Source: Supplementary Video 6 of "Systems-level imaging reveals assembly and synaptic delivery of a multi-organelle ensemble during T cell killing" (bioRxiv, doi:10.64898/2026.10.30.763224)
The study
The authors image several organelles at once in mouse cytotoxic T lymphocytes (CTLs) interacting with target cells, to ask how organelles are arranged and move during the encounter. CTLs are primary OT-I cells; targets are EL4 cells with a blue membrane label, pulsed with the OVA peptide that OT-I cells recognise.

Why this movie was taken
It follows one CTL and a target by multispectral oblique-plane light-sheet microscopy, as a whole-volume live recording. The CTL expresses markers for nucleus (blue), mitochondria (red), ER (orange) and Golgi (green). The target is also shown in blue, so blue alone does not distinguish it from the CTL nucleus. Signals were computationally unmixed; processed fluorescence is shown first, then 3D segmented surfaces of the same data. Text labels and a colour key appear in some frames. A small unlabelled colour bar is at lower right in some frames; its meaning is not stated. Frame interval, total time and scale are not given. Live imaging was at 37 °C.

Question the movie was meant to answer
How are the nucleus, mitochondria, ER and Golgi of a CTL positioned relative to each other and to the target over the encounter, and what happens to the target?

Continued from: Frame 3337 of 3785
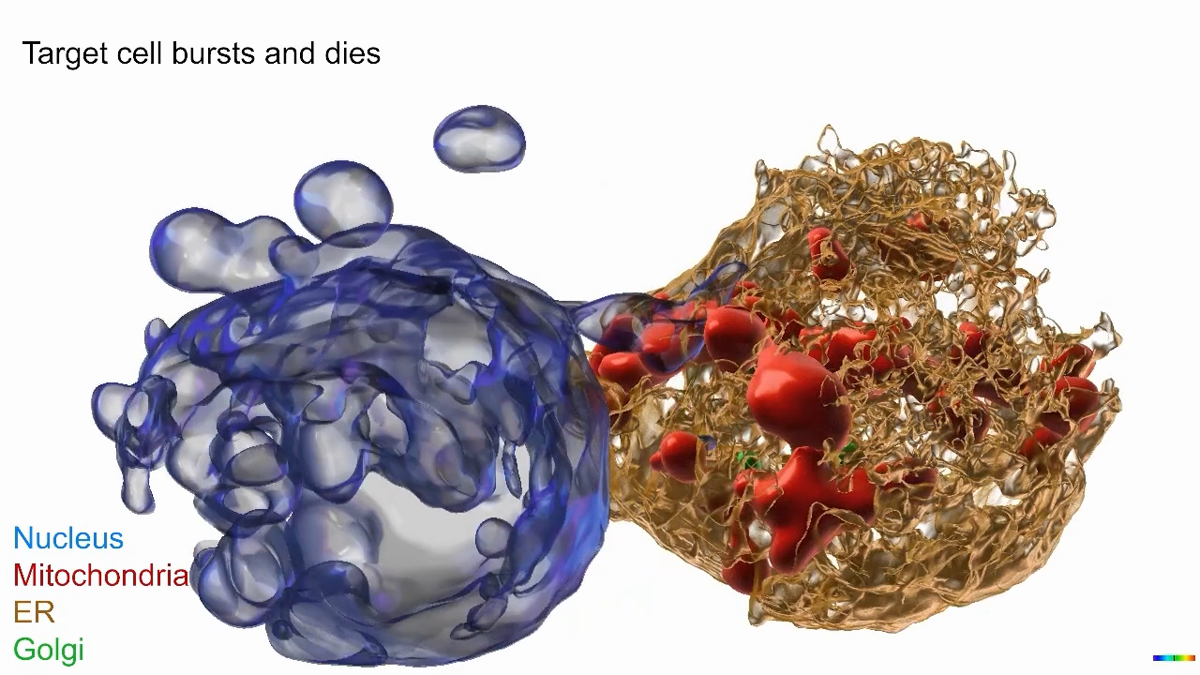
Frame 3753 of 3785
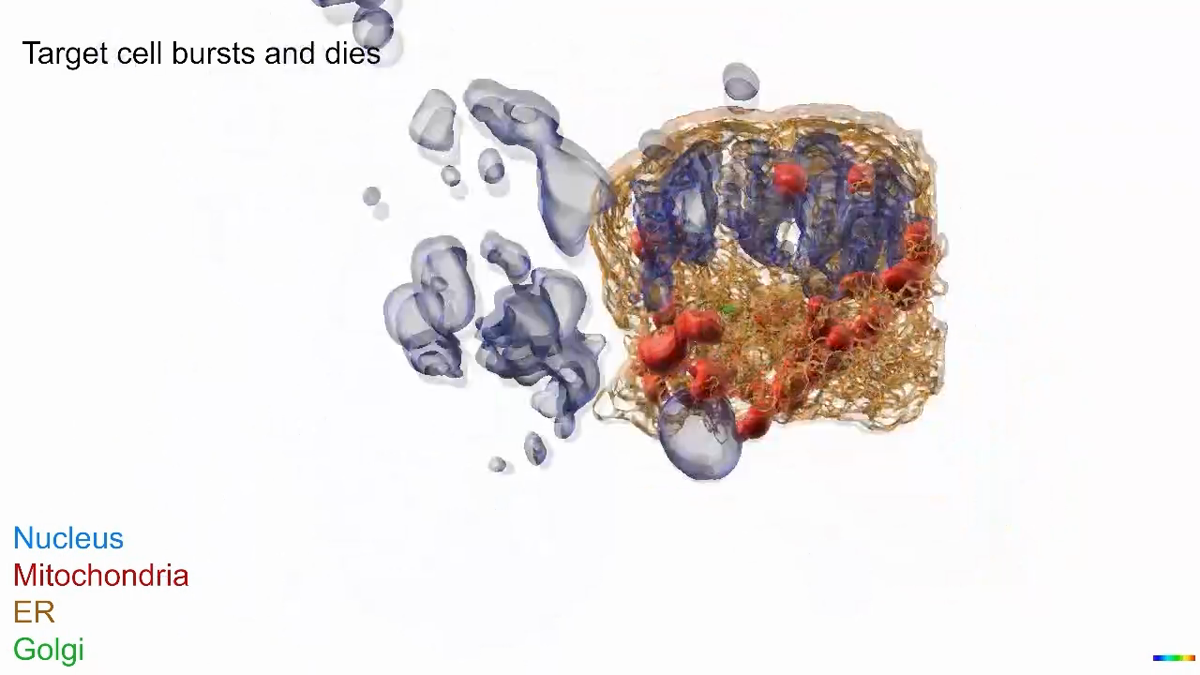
The target disintegrates while the CTL survives and dismantles its killing arrangement. The target's lobed shell opens into a ring of rounded compartments with ragged sheets, then into separate membrane pieces. This fits continued blebbing and loss of membrane integrity, though a cropped volume may exaggerate the final loss.

The CTL at first stays joined to it: a target-labelled collar, then a round compartment, overlies the CTL's contact side, probably a target bleb pressed against it. The nucleus is outlined again behind the cluster, so it was not lost. The Golgi sits among mitochondria near the contact, next shows as scattered pieces with one at the far end, and then forms a compact clump that is still on the target side, with the nucleus around and behind it, as most of the CTL stands clear of the target body.

Only in the following state does the order reverse: the folded nucleus faces the target remains and the Golgi and mitochondria lie behind it. The target remains keep a similar orientation across this change, so the viewpoint does not explain it. The centrosome may have moved away, restoring migratory polarity, or the whole CTL may have rolled. At the end, nucleus and cluster lie side by side relative to the debris, so stable rear polarity is not established.

A smooth sphere with the shared label appears within the CTL's rear outline. It could be a target vesicle behind, on or inside the cell, or a nuclear lobe; uptake is not shown.

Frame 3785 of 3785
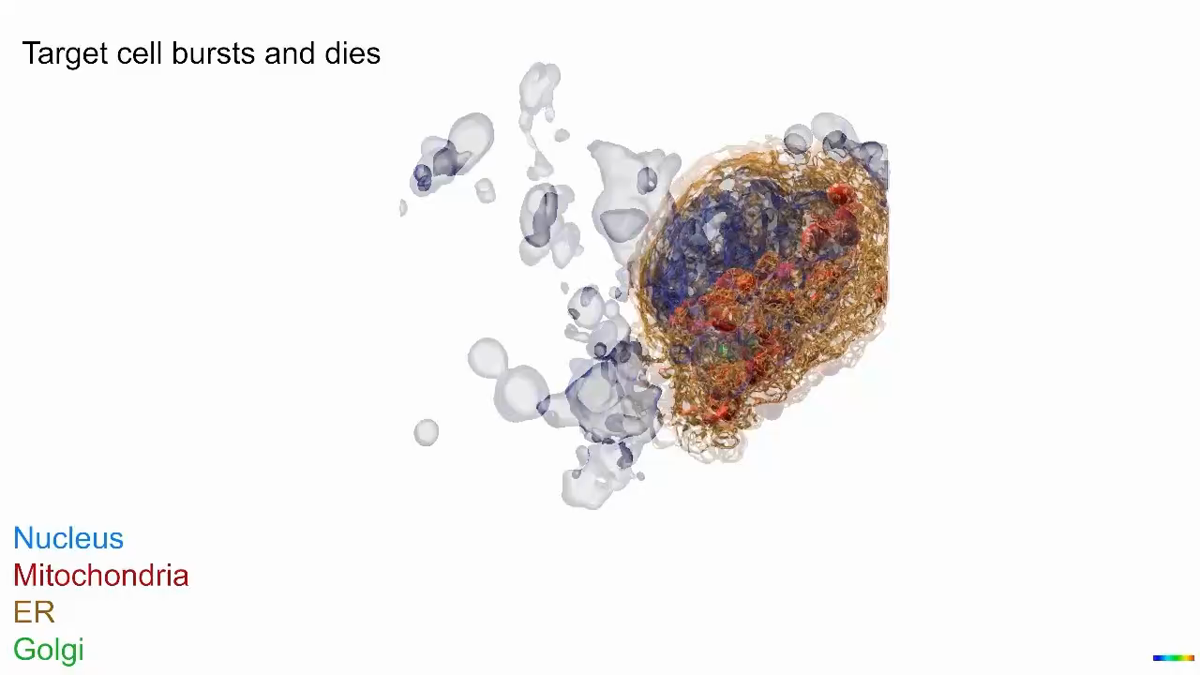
The dead target persists only as detached membrane vesicles that shift and regroup from one time point to the next, as loose debris would, with no body re-forming. The CTL stays alive in outline: its folded nucleus remains one mass inside a continuous ER mesh. In other studies, the tightly ordered lipids of the CTL membrane protect it from its own perforin, which may explain why only one cell bursts.

The CTL goes from broad to more tapered, with the nucleus filling one end and the mitochondria and small Golgi pieces toward the narrower, ER-rich end. This resembles the earlier migratory layout and could be a uropod re-forming. However, that end still borders the densest debris, so it could equally be a remnant of the contact, and I cannot confirm departure. The flat far edge is probably cropping.

One large vesicle stays against the CTL almost to the end and others lie along its far side; adhesion is likely, but engulfment is not shown. The last images merely fade.

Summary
The CTL reorganises its organelles as a group around its encounter with the target. Times are video frames, since no elapsed time is given and much of the playback is rotation or sectioning. While migrating (209–883), it carries its nucleus in front, with Golgi and most mitochondria in the uropod, and the nucleus folds strongly before the target is shown (848–883). It meets the target nucleus-first (from 890), then shortens its tail, leaving Golgi, mitochondria and ER clustered behind the nucleus (1086–1975). The cluster next moves past the nucleus to the contact side (2045–2206) and is labelled as delivered by 2290. Dynein drawing in the centrosome, known from other T cells [PMC6608937], probably drives this, though neither is marked. Sectioning of the delivered state shows Golgi nested among mitochondria, threaded by ER, in a hollow of the nucleus (2625–3257). The target is still whole at 3333 and ruptured in the next state (3340); it ends as vesicles (3753–3785), probably through perforin and granzymes, which were not imaged. The CTL survives. Its Golgi is still on the target side at 3599, but by 3669 the nucleus faces the remains and the Golgi and mitochondria lie behind it.

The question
Partly answered. The sequence of arrangements is clear: nucleus leading and Golgi with mitochondria trailing (449, 993), a compact cluster behind the nucleus (1281, 1729), then Golgi and most mitochondria between nucleus and target (2625, 2745, 3065, 3257). The swing is not a viewing effect: with the pair in nearly the same orientation, visible Golgi goes from about 60% to 15% of the CTL's width from its target-facing edge (2045–2178). A companion movie of another CTL carries labels for the same three steps. ER surrounds the nucleus and threads the cluster throughout, while a few mitochondria are left behind. The target bursts (3340) and fragments (3785), an outcome the authors also label. The movie does not give timing, secretion, or the cause of death, and it cannot show that delivery is required for killing. Rolling of the whole CTL could contribute to both the swing and the late reversal, so the final arrangement stays ambiguous.

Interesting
1. The nucleus is notched on whichever side the organelles lie: at its rear in the migrating cell (757) and toward the synapse after delivery (2625, 3257). The cluster or its microtubules may indent it, or existing folds may accommodate the organelles. I am moderately sure of the shape, not the cause. Image centrosome and lamin together, and perturb dynein or microtubules.

2. Mitochondria form a broad C around the Golgi (2865), while a few stay over the nucleus (3257). The arc could supply ATP and buffer calcium near secretion. I am fairly sure of the nesting in this cell, but not of its function. Compare more cells, image mitochondrial calcium and granule release, and disrupt Miro-dependent mitochondrial transport.

3. Before bursting, the target contains hollows that appear small (2045), enlarge and change shape (2206, 2625) and lie as several bodies in the last whole state (3333). Recurrence over several states argues against a single segmentation fault, but they could be membrane infolds, internalised label or early damage, so confidence in their nature is low. Check raw volumes, image targets without CTLs, and add an extracellular dye with a death reporter.

